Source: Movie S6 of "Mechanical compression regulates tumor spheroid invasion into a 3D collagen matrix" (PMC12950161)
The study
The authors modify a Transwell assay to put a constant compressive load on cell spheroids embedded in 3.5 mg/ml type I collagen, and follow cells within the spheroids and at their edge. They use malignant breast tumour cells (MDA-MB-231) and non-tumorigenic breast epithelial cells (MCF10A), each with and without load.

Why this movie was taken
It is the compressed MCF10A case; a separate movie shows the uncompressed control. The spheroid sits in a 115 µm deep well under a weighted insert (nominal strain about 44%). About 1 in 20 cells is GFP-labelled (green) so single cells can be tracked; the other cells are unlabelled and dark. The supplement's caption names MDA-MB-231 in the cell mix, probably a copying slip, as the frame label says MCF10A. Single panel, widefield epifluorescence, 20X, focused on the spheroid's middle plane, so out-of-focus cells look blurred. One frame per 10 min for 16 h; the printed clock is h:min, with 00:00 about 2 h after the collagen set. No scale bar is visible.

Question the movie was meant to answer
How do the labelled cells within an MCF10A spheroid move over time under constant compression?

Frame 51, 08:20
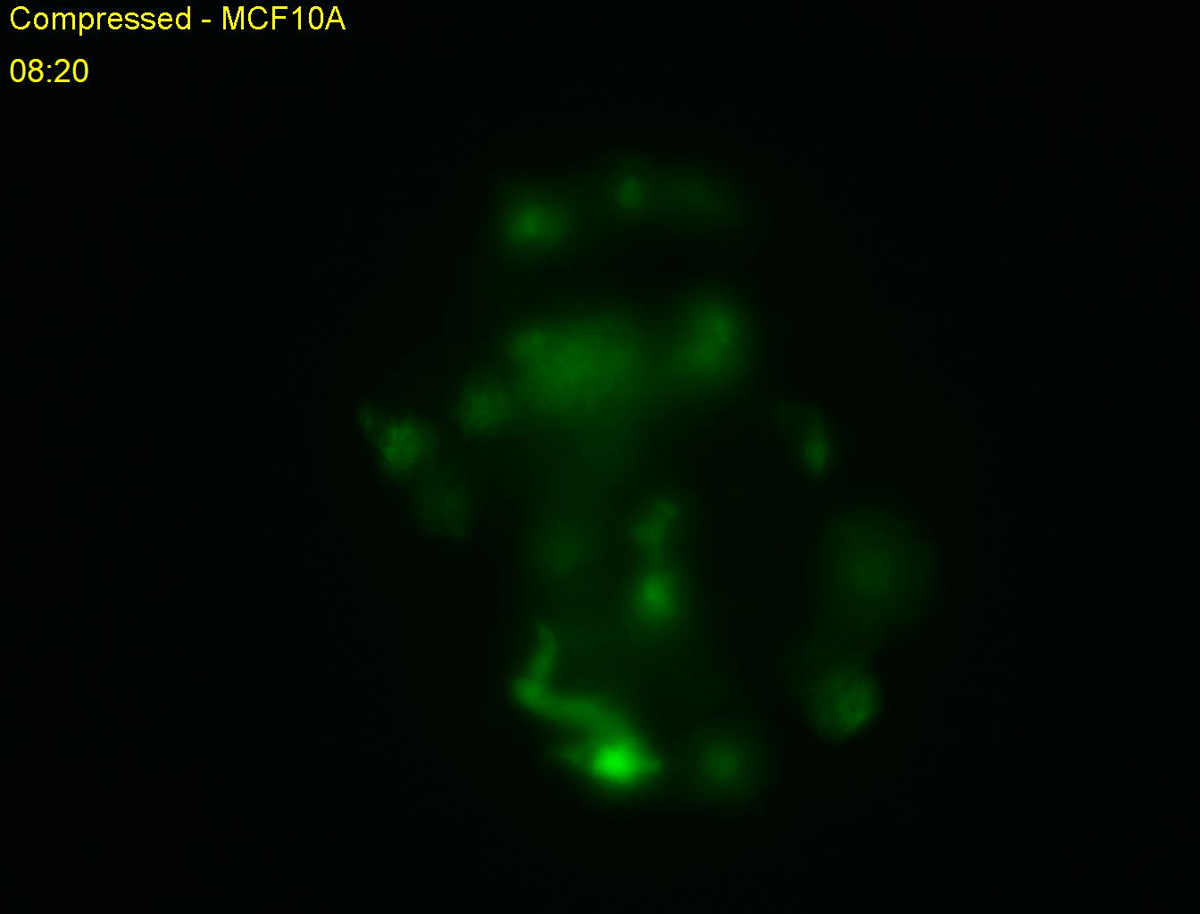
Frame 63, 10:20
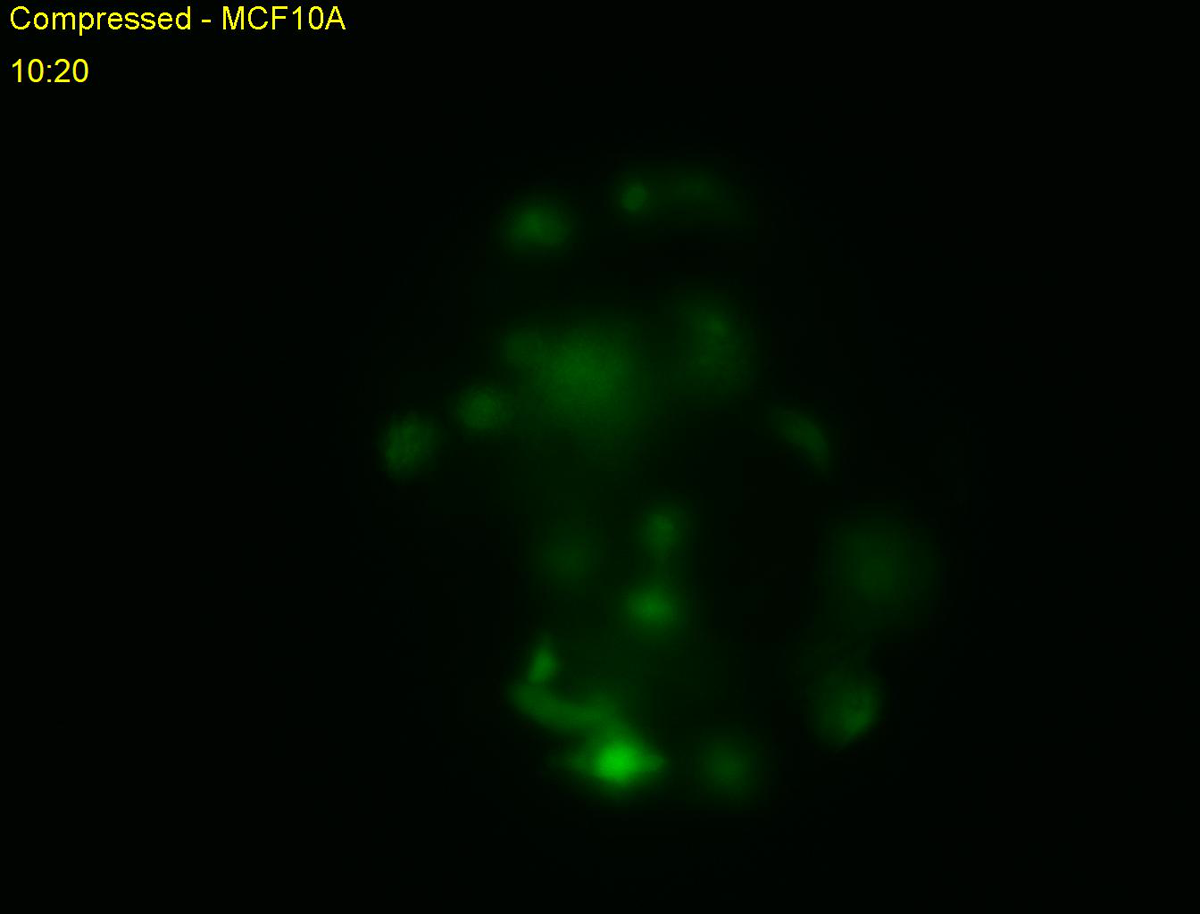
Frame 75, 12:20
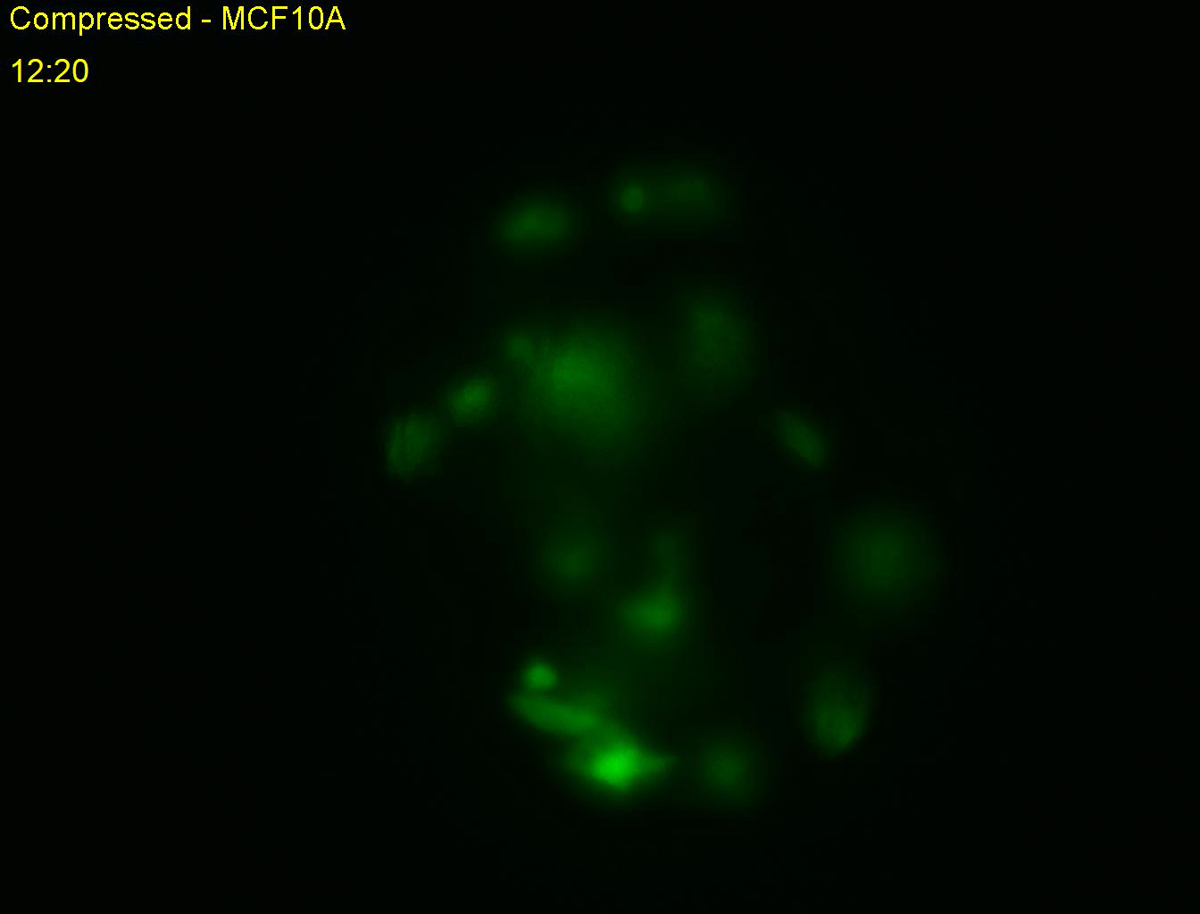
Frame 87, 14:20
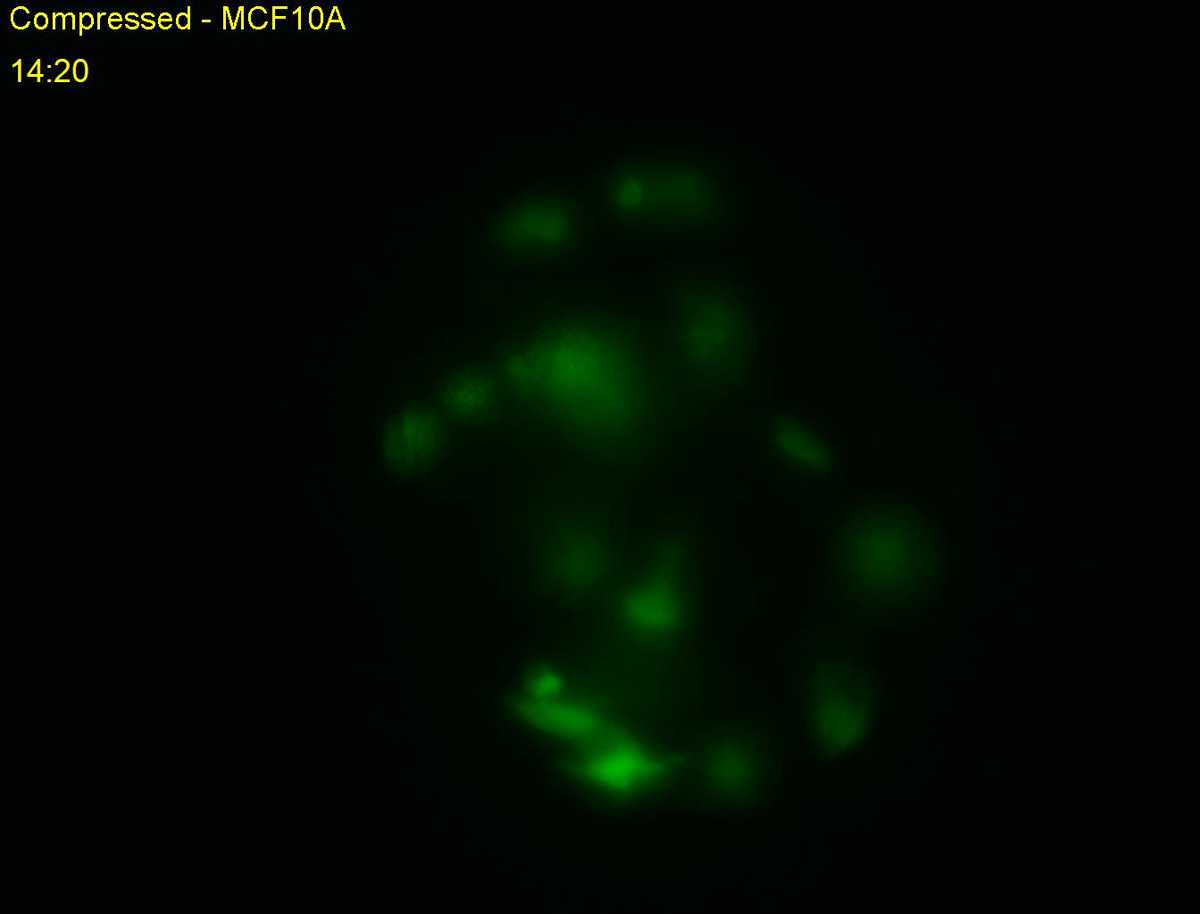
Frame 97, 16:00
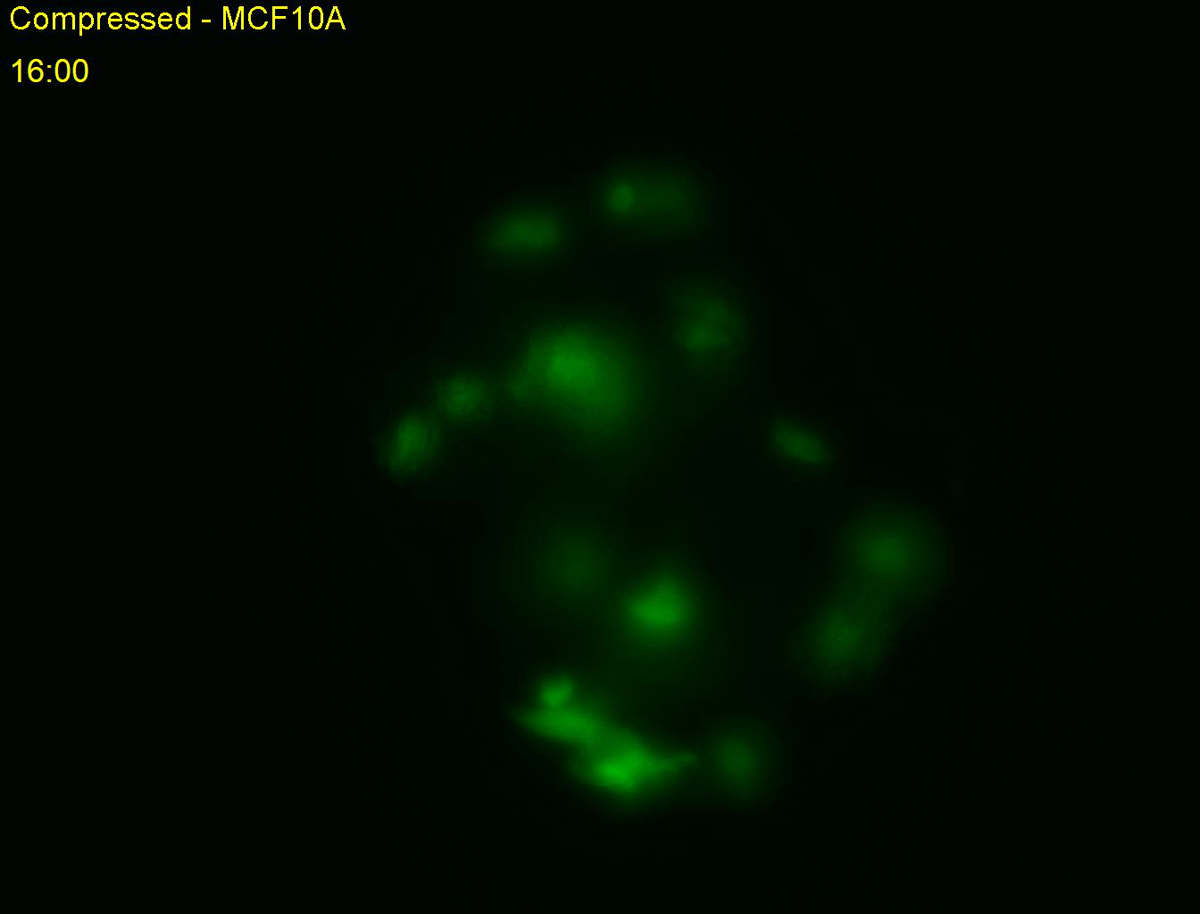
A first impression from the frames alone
A regrown process narrows at its base, rounds up and persists as a separate GFP-filled body. Seen: the knob grows a thin inward process at about 07:40 to 08:10. The process thickens into a rod (08:20 to 09:00), narrows at its base (09:30 to 10:20), shortens and rounds into a small compact body with a dark gap by about 11:50. That body is still bright at 16:00. The notes describe the steps, but not the possibility that a cell pinched off part of itself. Inference: a process severed by local contraction could reseal as an anucleate fragment that keeps cytosolic GFP for hours. The duller explanation is a second small labelled cell that was overlapping and slid out along the arm; I consider it at least as likely. Survival for about four hours means the membrane stayed intact either way.

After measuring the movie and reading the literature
Apparent pinched-off cell piece may be a neighbour
In one spot of one compressed spheroid, a glowing process narrows at its base and rounds up as a separate body, but the movie cannot tell a broken-off cell piece from a second glowing cell that overlapped the first and slid clear, which is the likelier reading.

The described sequence is real, as one event. At the inner end of the bright bent cell near the spheroid pole, a thin process appears by frames 43-48, thickens to a rod, narrows at its base from frame 52 (08:30) and rounds into a compact body that lasts to 16:00. The rod of 19 x 8 µm becomes a body about 10-11 µm across. The valley at its base deepens but never reaches background, so complete severing is not shown. Drift, repeated frames and saturation do not explain it.

Whether a cell shed part of itself cannot be decided. There is no nuclear or membrane label and no z-stack, and the brightfield movie resolves no single cells inside the spheroid. The first reader's subtraction test does not discriminate, because two overlapping cells moving apart also conserve the sum. The measured budget is mixed: an early gain above (13.6k) matches a loss below (15k), as a fragment would give, but most of the arm's dimming comes later, while the upper region is also falling, and the arm then recovers.

I favour, at about 60%, a second labelled cell that overlapped the arm's end and slid clear. A distinct-looking object already sits there in the opening hours. The late body carries as much signal as many whole labelled objects, exceeding 8 of 17 at frame 76. The bright knob fades as the rod leaves, while the arm keeps a smooth end. A look-alike occurs in 1 of 3 other fluorescence movies, the uncompressed MCF10A control, where early frames show separate blobs. So the appearance does not need load.

Several measurements go against this reading. Early edge widths are similar for object and arm, so different depths are not shown. The ring that suggested a separate cell stands out from a matched null in only 2 of 5 frames. The early object merges into the knob at frames 37-43, so its identity with the late body is inferred. The rod is continuous with the knob at frames 48-51, and the body is the smallest compact object at frames 64, 76 and 97. A fragment (17%), an unresolved neck (11%) and separating sisters (10%) stay open.

The paper shows this spheroid at 0 and 16 h only and reports pooled motility. The nearest known result, fragments shed by tumour cells in capillary-like bifurcations, needs flow and gives smaller pieces. One ambiguous event in blurred widefield, most likely an overlap effect, merits little follow-up.

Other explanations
(a) Pinched-off anucleate fragment, about 17%. For: continuity at frames 48-51, progressive narrowing, smallest body, upper region gains 13.6k as the lower loses 15k over frames 44-48, and arm-mid signal falls 57.6k to 35.1k by frame 58. Against: most of the arm-mid fall (52.7k to 35.1k) comes after frame 48 while the upper region falls from 77k to 67k; the arm later regains 63k by frame 80, while the body stays at 70-79k, so focus or shape change is enough. Subtraction cannot decide: overlap also conserves the sum. (b) Late separation of sister cells, about 10%: cell-scale signal in both; no mitotic rounding seen. (c) Still one cell with an unresolved or out-of-focus neck, about 11%: the valley never reaches background. (d) A dying cell rounding up as sole account, about 2%: it stays bright for 7.5 h after the base narrows.

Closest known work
Nearest opened: PMC12376581 (passages): tumour cells shed nucleus-free fragments, mean 4.9 µm, in flow through capillary-like bifurcations, and at significantly lower rates in static conditions. Same: release of cytoplasmic fragments under mechanical confinement. Differs: suspended cells under shear, smaller fragments, nuclear stain. PMC8664939 (passages): KRas-transformed zebrafish epidermal cells pinch off their apical membrane in basal extrusion; differs in oncogene, tissue and actin ring. PMC13419584 (not opened, search summary): neutrophil cytoplasts in lung capillaries. PMC10350096 (not opened): preprint of the source. What would be left as new, if real, is a fragment from a non-transformed cell in a statically loaded spheroid; that is not shown here.

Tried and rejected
First crops missed the region. Raw ring score weak; the first filtered null used one radius against a best-of-four search, so it overstated the ring; the matched null weakens it to 2 of 5 frames. Contrast ratio dropped as depth evidence after the edge-width test, which has one failed arm reading at frame 24. Watershed arm totals leaked, replaced by fixed boxes. Signal subtraction rejected as non-deciding. Literature searches match titles and abstracts only.

